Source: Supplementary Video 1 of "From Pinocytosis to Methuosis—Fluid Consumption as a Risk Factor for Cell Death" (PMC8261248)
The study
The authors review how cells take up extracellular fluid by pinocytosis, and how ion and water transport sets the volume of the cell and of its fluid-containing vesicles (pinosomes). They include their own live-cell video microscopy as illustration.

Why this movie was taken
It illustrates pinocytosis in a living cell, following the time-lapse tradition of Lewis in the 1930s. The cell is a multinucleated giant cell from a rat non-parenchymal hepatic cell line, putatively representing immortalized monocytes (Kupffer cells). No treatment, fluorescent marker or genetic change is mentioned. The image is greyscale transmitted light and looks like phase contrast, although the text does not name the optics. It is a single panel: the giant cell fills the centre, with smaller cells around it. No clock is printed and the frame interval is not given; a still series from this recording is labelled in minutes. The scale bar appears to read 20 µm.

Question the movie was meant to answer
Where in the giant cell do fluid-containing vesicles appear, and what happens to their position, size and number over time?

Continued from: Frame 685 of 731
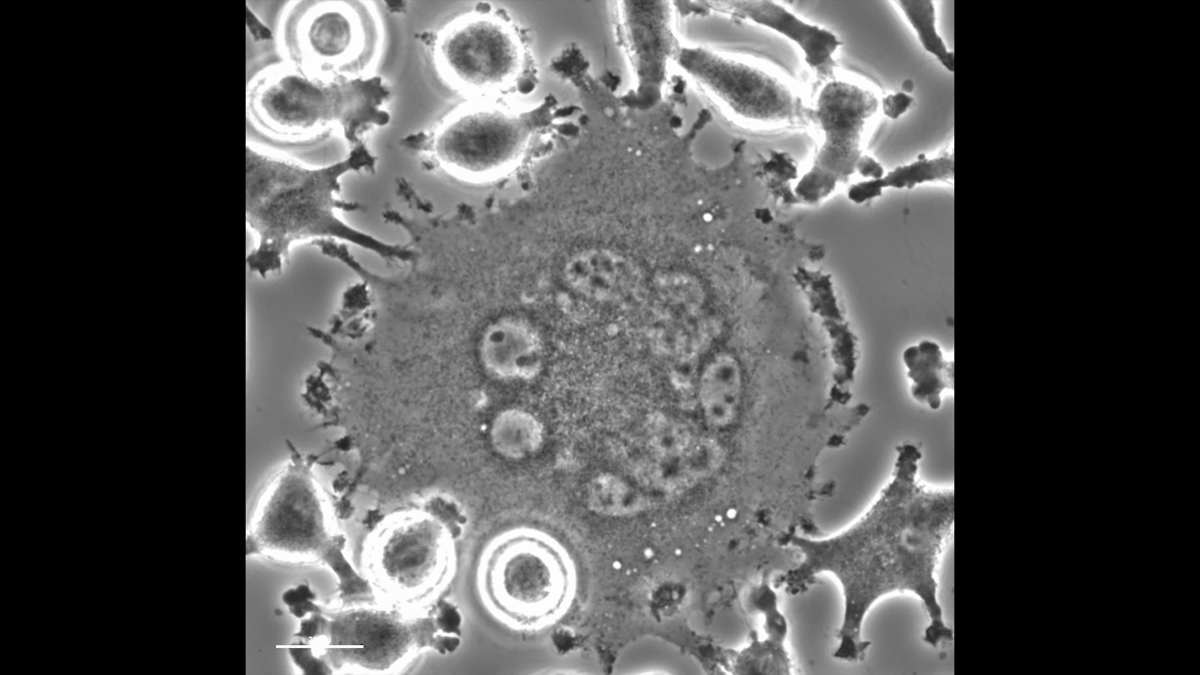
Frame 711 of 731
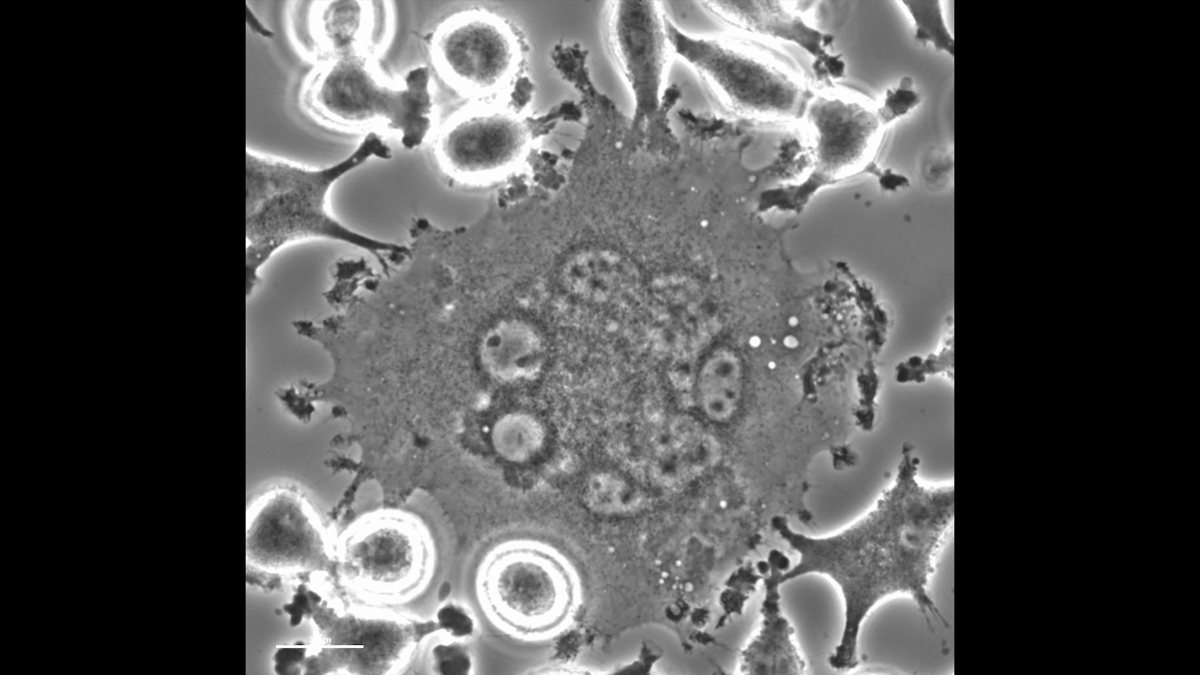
The giant cell runs a two-round uptake cycle at its right margin while a new ruffling front rises around the lower-left nucleus. On the right, a ring opens behind the ruffled edge at frame 689, holds a bright sphere by 694, and gives way by 698 to a pale, roughly 3–4 µm vesicle. This compacts to about 2.5 µm and travels some 7 µm inward by 707, then barely moves. Another ruffle beside it carries pale pockets at 707, and fresh spheres lie inward of it by now, while dark ruffles advance outward with the lamella.

Near the lower margin, another ring at frame 702 leaves several small spheres beside its remnants; the older lower-right vesicle keeps shrinking.

The perinuclear folds appear at frame 707 and now form a scalloped, expanding collar, resembling the earlier dorsal wave. No new vesicles accompany it, so its role in uptake remains open. The left edge meanwhile retracts into smooth arcs.

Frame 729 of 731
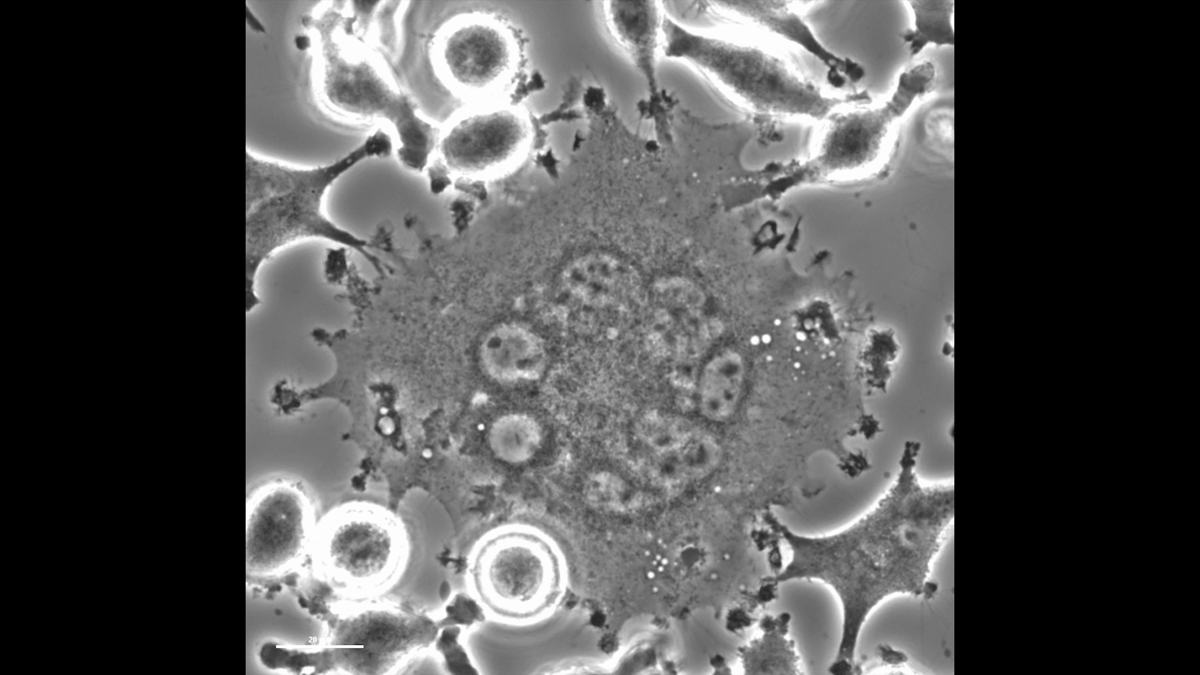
The giant cell completes one pinosome at its lower-left hotspot and immediately builds another cup beside it. A tuft opens into a ring by frame 717, and a bright, nearly 3 µm sphere sits beside its dark remnant by 720. That vesicle moves a few micrometres inward and shrinks to about 2 µm, consistent with ion and water loss. Farther out, a spiky ruffle surrounds a new bright centre at frame 726; its wall is now breaking up around a roughly 4 µm vesicle and a smaller companion.

The perinuclear collar meanwhile spreads outward and fragments into tufts. Because the first cup started ahead of it, the wave probably did not initiate that uptake, and no vesicles clearly arise from the collar itself.

On the right, the long ruffle breaks up, and a ring at frame 726 now holds pale pockets. Two older spheres inward of it have come almost into contact, yet remain separate and smaller, so shrinkage again proceeds without visible fusion. A fresh ring at the upper right shows that uptake sites are still being renewed.

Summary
The giant cell drinks through actin-rich ruffles, mostly near its rim and partly on its upper surface. Ruffles curl into rings around pale fluid, and as the wall disperses, one or several vesicles remain. These round up, brighten, move inward several micrometres and shrink, often to specks within tens of frames. Exported ions followed by water would explain the shrinkage, as shown in other macrophages [PMC9203271], although tubules could also remove volume: one vesicle deflated into a branched shape and divided (frames 129–151).

Uptake came in bursts that shifted between sectors: upper-surface cups collapsed into vesicles by frames 196–231, the lower-left patch went quiet after about frame 433 and restarted at 473–485, and the upper-right and right sectors became busier at 545–575 and 689–711. A lower-margin ruffle produced many vesicles at 640–651. Some vesicles probably fused (frames 121–125, 196, 321–325), but none clearly regrew; a new cup's product beside an older vesicle (385–399) left the older one shrinking. Ruffling also drove lamellae into concave arcs while other edges retracted. Through frame 729, the nuclei kept their ring and uptake continued, without lasting build-up of large vacuoles.

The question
The movie answers this partly. Position is clear: visible vesicles arise at peripheral or upper-surface ruffles (frames 473–485, 611–629, 689–698), then move inward, often slowing near the nuclei (373, 707). Size is fairly clear: the larger ones start at about 2.5–4 µm, rarely 5, and shrink, for example from about 3 to 2.3 µm at 561–575 and from 3.5 to 1.5 µm at 125–189. Number rises in local bursts (130–181, 211–227, 640–651) and falls again as vesicles fuse or fade (657–685), with no obvious lasting accumulation. Each picture is held for about four frames, so closure and fusion fall between pictures and are inferred, as is the mechanism of water loss. Small pinosomes escape detection, and unknown timing prevents rates in minutes.

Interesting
First, uptake returns to the same patches, especially at the lower left (frames 210–231, 316–344, 385–391, 473–485, 717–729). A lasting local signal may prime actin assembly. I am confident of the recurrence, less so of memory. Mapping cup sites against chance and imaging PIP3, Rac and F-actin reporters would test it.

Second, perinuclear ruffle fronts recur on different sides of the cell (55–77, 141–159, 253–289, 395–410, 569–583, 707–729) and leave few clear vesicles; those at 55–77, 253–289 and probably 569–583 reached the margin. Recurrent dorsal actin waves are known in fibroblasts [PMC4289068]. Here they may serve spreading more than drinking. I am fairly sure of the recurrence and unsure of the role. An actin reporter with fluid-phase dextran, plus PI3K or Arp2/3 inhibition, could separate the two roles.

Third, single ruffles often hold several pockets and yield several vesicles (445–456, 640–651), as in other macrophages [PMC8355319], and these then shrink unequally (511). Initial size, membrane transporters or fusion could set their fates. I am fairly sure of multiple yield, unsure of the cause. Fast volumetric imaging with membrane dye and dextran, then ion-channel blockers, would test this.

